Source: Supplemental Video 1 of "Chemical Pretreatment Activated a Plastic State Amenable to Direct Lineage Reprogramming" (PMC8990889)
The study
The authors treat cultured mouse fibroblasts with cocktails of small molecules, without added genes, and test whether a short chemical pretreatment affects their later conversion into other cell types, including neuron-like cells and skeletal muscle cells.

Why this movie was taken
It shows a culture put through the two-step muscle protocol, called CaMP-C6FS. Fibroblasts (most likely mouse embryonic fibroblasts; the caption does not say) are kept for 4 days in the pretreatment medium, which includes CHIR99021, 616452 and Forskolin, then switched to muscle medium with CHIR99021, 616452, Forskolin and SB431542 (C6FS). The culture is filmed on day 12. It is a single panel that looks like plain transmitted light, with no fluorescent marker described, so colour reports nothing specific. The file has 68 frames; frame interval, real duration and scale are not given, and no clock or scale bar is visible in the frames supplied.

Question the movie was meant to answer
What do the cells in this treated culture look like, and how do they behave over the clip?

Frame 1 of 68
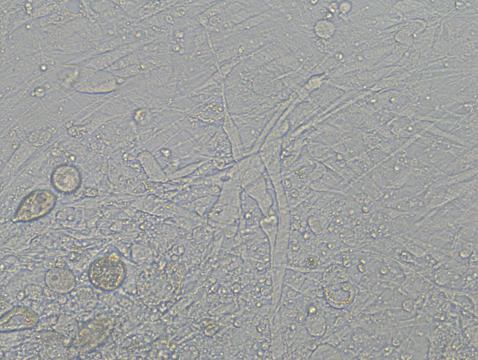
By day 12 this culture holds several cell states together, and some cells already have the long, strap-like build expected of muscle. Several smooth, elongated cells converge on a branching junction mid-field, and one runs on as a long, fairly uniform strap. They are probably myotubes, which form when myoblasts align and fuse, but no nuclei or striations can be resolved, so fusion and sarcomeres remain unproven. Around them, thin, flat, aligned cells look like a fibroblast layer that has not converted. Rounded or teardrop cells, some packed with granules, sit among many small vesicles and fragments; they could be detaching, stressed or dying, and some of the round ones could be preparing to divide.

From other work, CHIR99021 inhibits GSK3 and so stabilises β-catenin, Forskolin raises cAMP, and 616452 and SB431542 block TGF-β-family receptors, whose signalling supports the fibroblast state and restrains myogenesis. The cocktail should therefore loosen fibroblast identity and permit a muscle programme.

Mature myotubes can twitch spontaneously when calcium released from the sarcoplasmic reticulum drives actin–myosin shortening. The clip can test whether any of these cells do so. One frame cannot show contraction; repeated shortening and relaxation of the same cell, tugging on its neighbours, would be the evidence.

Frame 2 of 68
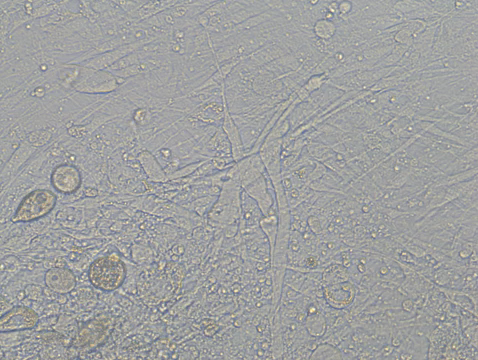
A cell at the branching junction is already contracting. Between frames 1 and 2 the junction is drawn toward the broad lobes below it while tissue in the lower lobe is drawn up to meet it. The segment between them shortens by about 0.5% more, to roughly 1% below its resting length. Two ends approaching each other mark active shortening, since drift of the dish would carry both the same way. The movement is slight, yet the flat cells away from the junction stay still.

The contracting unit is an oblique fibre that runs from the arms on one side, through the junction, into the lobes on the other. It is probably a myotube pulling with actin and myosin after a rise in cytosolic calcium, though nothing here reports calcium. The spindle-shaped cell and the long strap remain at rest, so the pull is confined to one fibre. The rounded and granular cells hold their outlines, with no blebbing, detachment or division.

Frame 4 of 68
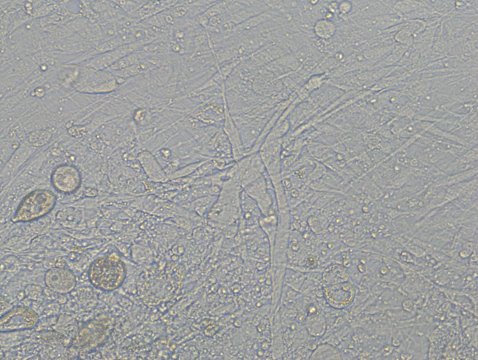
One fibre relaxes and a second contracts, so more than one cell in this culture can shorten. By frame 3 the junction and lower lobe have moved apart again, almost back to the oblique fibre's resting length. At frame 4 the spindle-shaped cell is drawn toward the junction while the long strap beyond it is drawn the opposite way. The distance between them falls by about 1%, and the small bright-edged cell against the strap is dragged along.

The spindle and the strap therefore probably belong to one long fibre that crosses the junction, or to two cells that fire together. The oblique fibre stays at rest during this twitch, so the two are not activated together although they cross at the same place. Each probably has its own trigger for calcium release. The flat and granular cells away from them are not pulled.

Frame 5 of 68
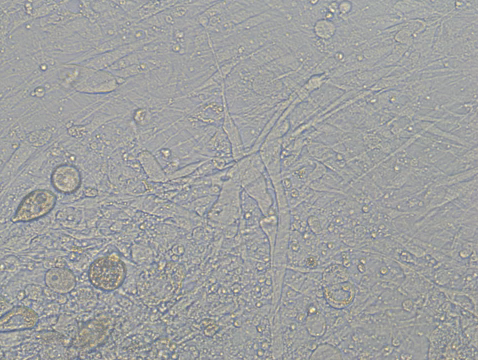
The spindle–strap fibre has relaxed completely by frame 5. The spindle-shaped cell and the strap move apart to their resting positions, and the small bright-edged cell, which the strap had dragged, springs back toward its place. This twitch thus rises and falls within about one frame on each side of its peak.

Shortening followed by full recovery at this speed is what a muscle twitch does. Calcium released from the sarcoplasmic reticulum is probably pumped back, myosin lets go of actin, and elastic attachments restore the cell's length. A crawling or detaching fibroblast would not reverse so quickly or so exactly. The oblique fibre through the junction is also at rest here. The rounded and granular cells are unchanged.

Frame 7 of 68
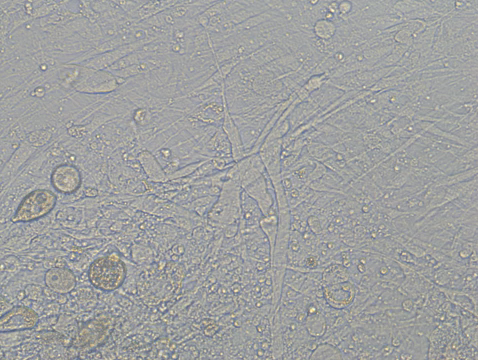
The oblique fibre contracts again at frame 7, five frames after its first peak, so it is beating repeatedly. The junction and the lower lobe converge once more, and the segment between them shortens by about 1.3%. The broad lobes below the junction and the arms leading into it move with the fibre, while the spindle-shaped cell shifts only slightly and the strap stays at rest.

A third contractile unit shows itself in frames 6 and 7. The thin band between the teardrop cell and the junction slides toward the junction, as does one arm on the opposite side. At frame 6, before the oblique fibre fires, this pull nudges the junction slightly the other way. The teardrop cell is drawn along at the band's outer end, as expected if it sits on or is attached to the fibre. The large granular round cell stays still, so the pulls follow particular fibres and do not spread through the whole layer.

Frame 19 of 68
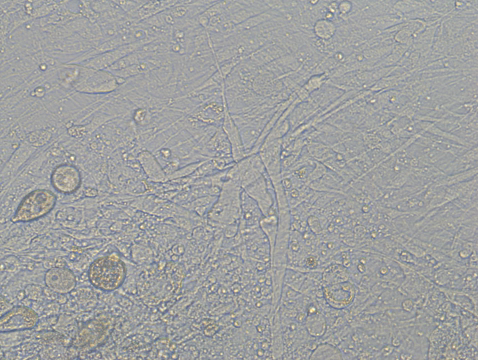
At least three fibres now beat at their own times. The oblique fibre relaxes by frame 9 and contracts again at frames 13 and 19, so with frame 7 it keeps a regular interval of six frames. It shortens quickly, by about 1.4%, and takes about two frames to relax. The side band contracts at frames 11 to 12 and 16 to 17, about every five frames, drawing the teardrop cell inward with it. The spindle–strap fibre gives one weak twitch at frames 16 to 17, less than half as strong as at frame 4. A faint, separate pull at frames 10 to 11 comes from an outlying patch of the layer beyond the arms, probably from a cell mostly out of view.

Different intervals argue against one shared pacemaker. Mouse myotubes in other cultures contract without any nerve when their calcium and membrane potential fluctuate spontaneously (PMC6190753), which probably explains these rhythms. The flat and round cells away from the fibres stay still, with no fusion, division or detachment.

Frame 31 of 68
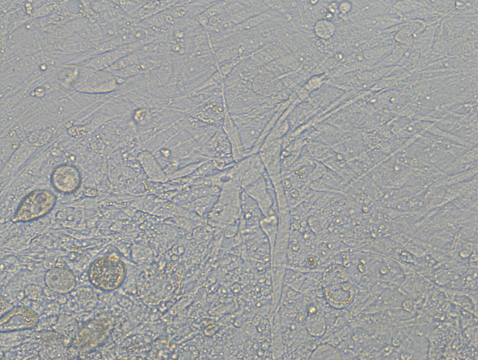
The oblique fibre keeps its six-frame rhythm, contracting at frames 25 and 31 and returning to the same resting length between. The spindle–strap fibre also fires at frame 25, and because both pull at once the tissue around the junction moves further than in the earlier beats. This overlap looks like coincidence, since the strap stays slack at frame 31. The outlying patch beyond the arms twitches again near frame 27.

The side band has stopped. Its earlier pace of about five frames predicts several beats here, yet neither the band nor the teardrop cell is pulled. Its excitation may have fallen below threshold, or its calcium store may need time to refill, but the movie reports neither.

The flat cells neither crawl nor remodel their edges while these beats go by. The interval is therefore short compared with migration, fusion or division, and cannot show whether conversion is still progressing.

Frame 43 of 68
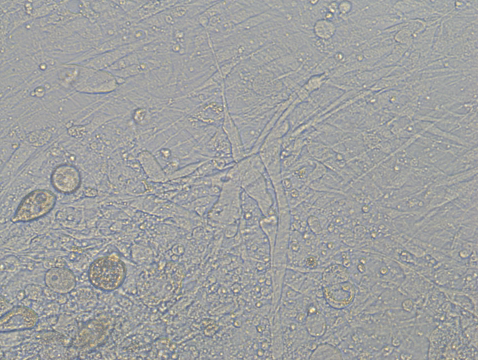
The oblique fibre contracts at frames 36 to 37 and again at frame 43, still close to six frames apart. The spindle–strap fibre twitches at frame 38, just as the oblique fibre is relaxing, with the spindle-shaped cell and the strap drawn toward each other and the bright-edged cell dragged aside. Peaking in neighbouring frames but not together supports two separately triggered units that merely cross at the junction. The side band remains silent.

In the body, skeletal muscle normally waits for a nerve to release acetylcholine, and none is known to be present here. Nerve-free rat myotubes in other cultures nevertheless fire action potentials and contract spontaneously (PMC5095645), so beating without a nerve is compatible with skeletal muscle. It does not prove that identity, because heart muscle also beats by itself. The rounded and granular cells have not divided, blebbed or detached.

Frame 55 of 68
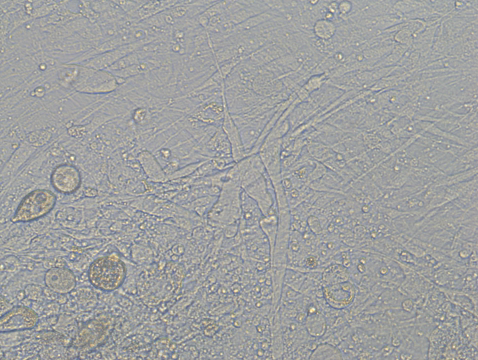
The oblique fibre contracts at frames 49 to 50 and at frame 55, relaxing fully each time, while the spindle–strap fibre gives a twitch of its own at frame 52. At that moment the oblique fibre is close to its resting length, so activity in one again fails to spread to the other. The outlying patch beyond the arms twitches around frames 48 to 49. The side band and the teardrop cell stay still.

The return to the same resting length argues against fatigue or contracture over these beats. In other cultured muscle, prolonged high calcium can keep myosin cycling on actin and leave myotubes shortened, balled up or torn from the dish, and none of that is visible. The attachments hold at each pull, and calcium is probably cleared between beats. The flat, rounded and granular cells around the fibres are unchanged.

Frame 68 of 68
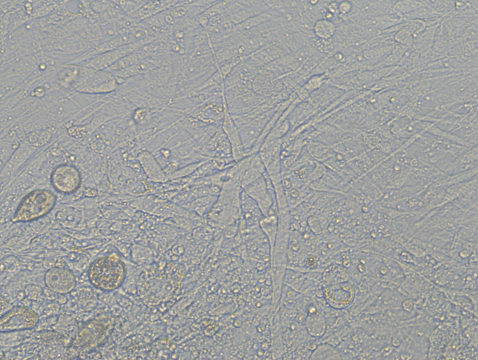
The culture is still contracting when the clip ends. The oblique fibre beats at frames 61 and 67, six frames apart, and is relaxing in the last frame. The spindle–strap fibre fires at frame 61 together with it, then alone at frame 65, dragging the bright-edged cell both times. That gap of four frames is its shortest, so its rhythm is irregular. The outlying patch twitches at frames 64 to 65, and the side band stays silent.

The oblique fibre's shortening of about 1.6% at the end matches its earlier beats, so it shows no sign of tiring. These cells therefore couple some spontaneous trigger to reversible shortening, which is a working function of muscle and more than an elongated shape. What type of muscle they are is not shown. Myosin heavy chain, α-actinin and a cardiac marker such as cardiac troponin T would test identity, and calcium imaging would show whether each fibre has its own trigger.

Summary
By day 12 the culture is a mixture of cell states, and some of its elongated cells contract. Long, strap-like cells, probably myotubes, meet at a branching junction among flat fibroblast-like cells, with rounded, teardrop and granular cells nearby. From other work, CHIR99021 stabilises β-catenin, Forskolin raises cAMP, and 616452 and SB431542 block TGF-β-family signalling, which should weaken fibroblast identity and permit a muscle programme. The movie begins after that conversion, so it shows the outcome, not the process.

At least three contractile units can be told apart. An oblique fibre through the junction beats about every six frames, twelve times in the clip (near frames 2, 7, 13, 19, 25, 31, 37, 43, 49, 55, 61 and 67), shortening by about 1–1.7% and recovering fully. A spindle–strap fibre twitches irregularly at frames 4, 16–17, 25, 38, 52, 61 and 65, usually by about 1% but more weakly at 16–17, dragging the bright-edged cell beside the strap. A side band running to the teardrop cell contracts in the opening frames and at frames 6–7, 11–12 and 16–17, then falls silent. A fourth, fainter pull recurs in an outlying patch (10–11, 27, 48–49, 64–65). Tissue away from these fibres stays still. No division, fusion, blebbing or detachment was seen. Real times are unknown, so no beat rate can be given.

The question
The movie answers it well. The treated culture holds smooth, elongated, myotube-like cells within a fibroblast-like layer, beside rounded and granular cells, and the elongated cells contract spontaneously and repeatedly. The movements are tiny, but each of the two main fibres draws its two ends toward each other and then relaxes, while neighbouring cells do not move; drift or image flicker would not do this. The authors' caption calls them contractile skeletal muscle cells, which fits. The movie alone shows contractile function, not skeletal identity, because no muscle marker is imaged, and without an untreated control it cannot credit the contraction to the pretreatment.

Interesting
First, the fibres cross at one junction yet fire separately: the oblique and spindle–strap fibres coincide at frames 25 and 61 but otherwise mostly peak apart. They are probably separate myotubes that overlap. A single branched myotube is still possible, because action potentials can fail at myotube branch points (PMC5095645). Membrane and nuclear dyes, with calcium imaging of both branches, would separate these.

Second, the rhythms differ in kind: one is regular, one irregular, and one stops after frame 17. Nerve-free mouse myotubes contract through spontaneous changes in calcium and membrane potential (PMC6190753), and each fibre may have its own such trigger. Why the side band stops is open; sub-threshold excitation or slow refilling of calcium stores are guesses. Longer filming with a calcium dye and an acetylcholine-receptor blocker would test this.

Third, regular self-beating also raises a cardiac-like fate, since a related cocktail with CHIR99021, SB431542 and Forskolin has been used to push rat cardiac fibroblasts toward cardiomyocyte-like cells (PMC11148126). The independent rhythms of touching fibres favour skeletal muscle, because coupled heart cells tend to synchronise, but confidence is moderate. Skeletal and cardiac markers, such as myogenin and cardiac troponin T, would decide. The granule-packed round cells remain unexplained; lipid storage or dying, vacuolated cells are both possible, and BODIPY with a death dye would test this.

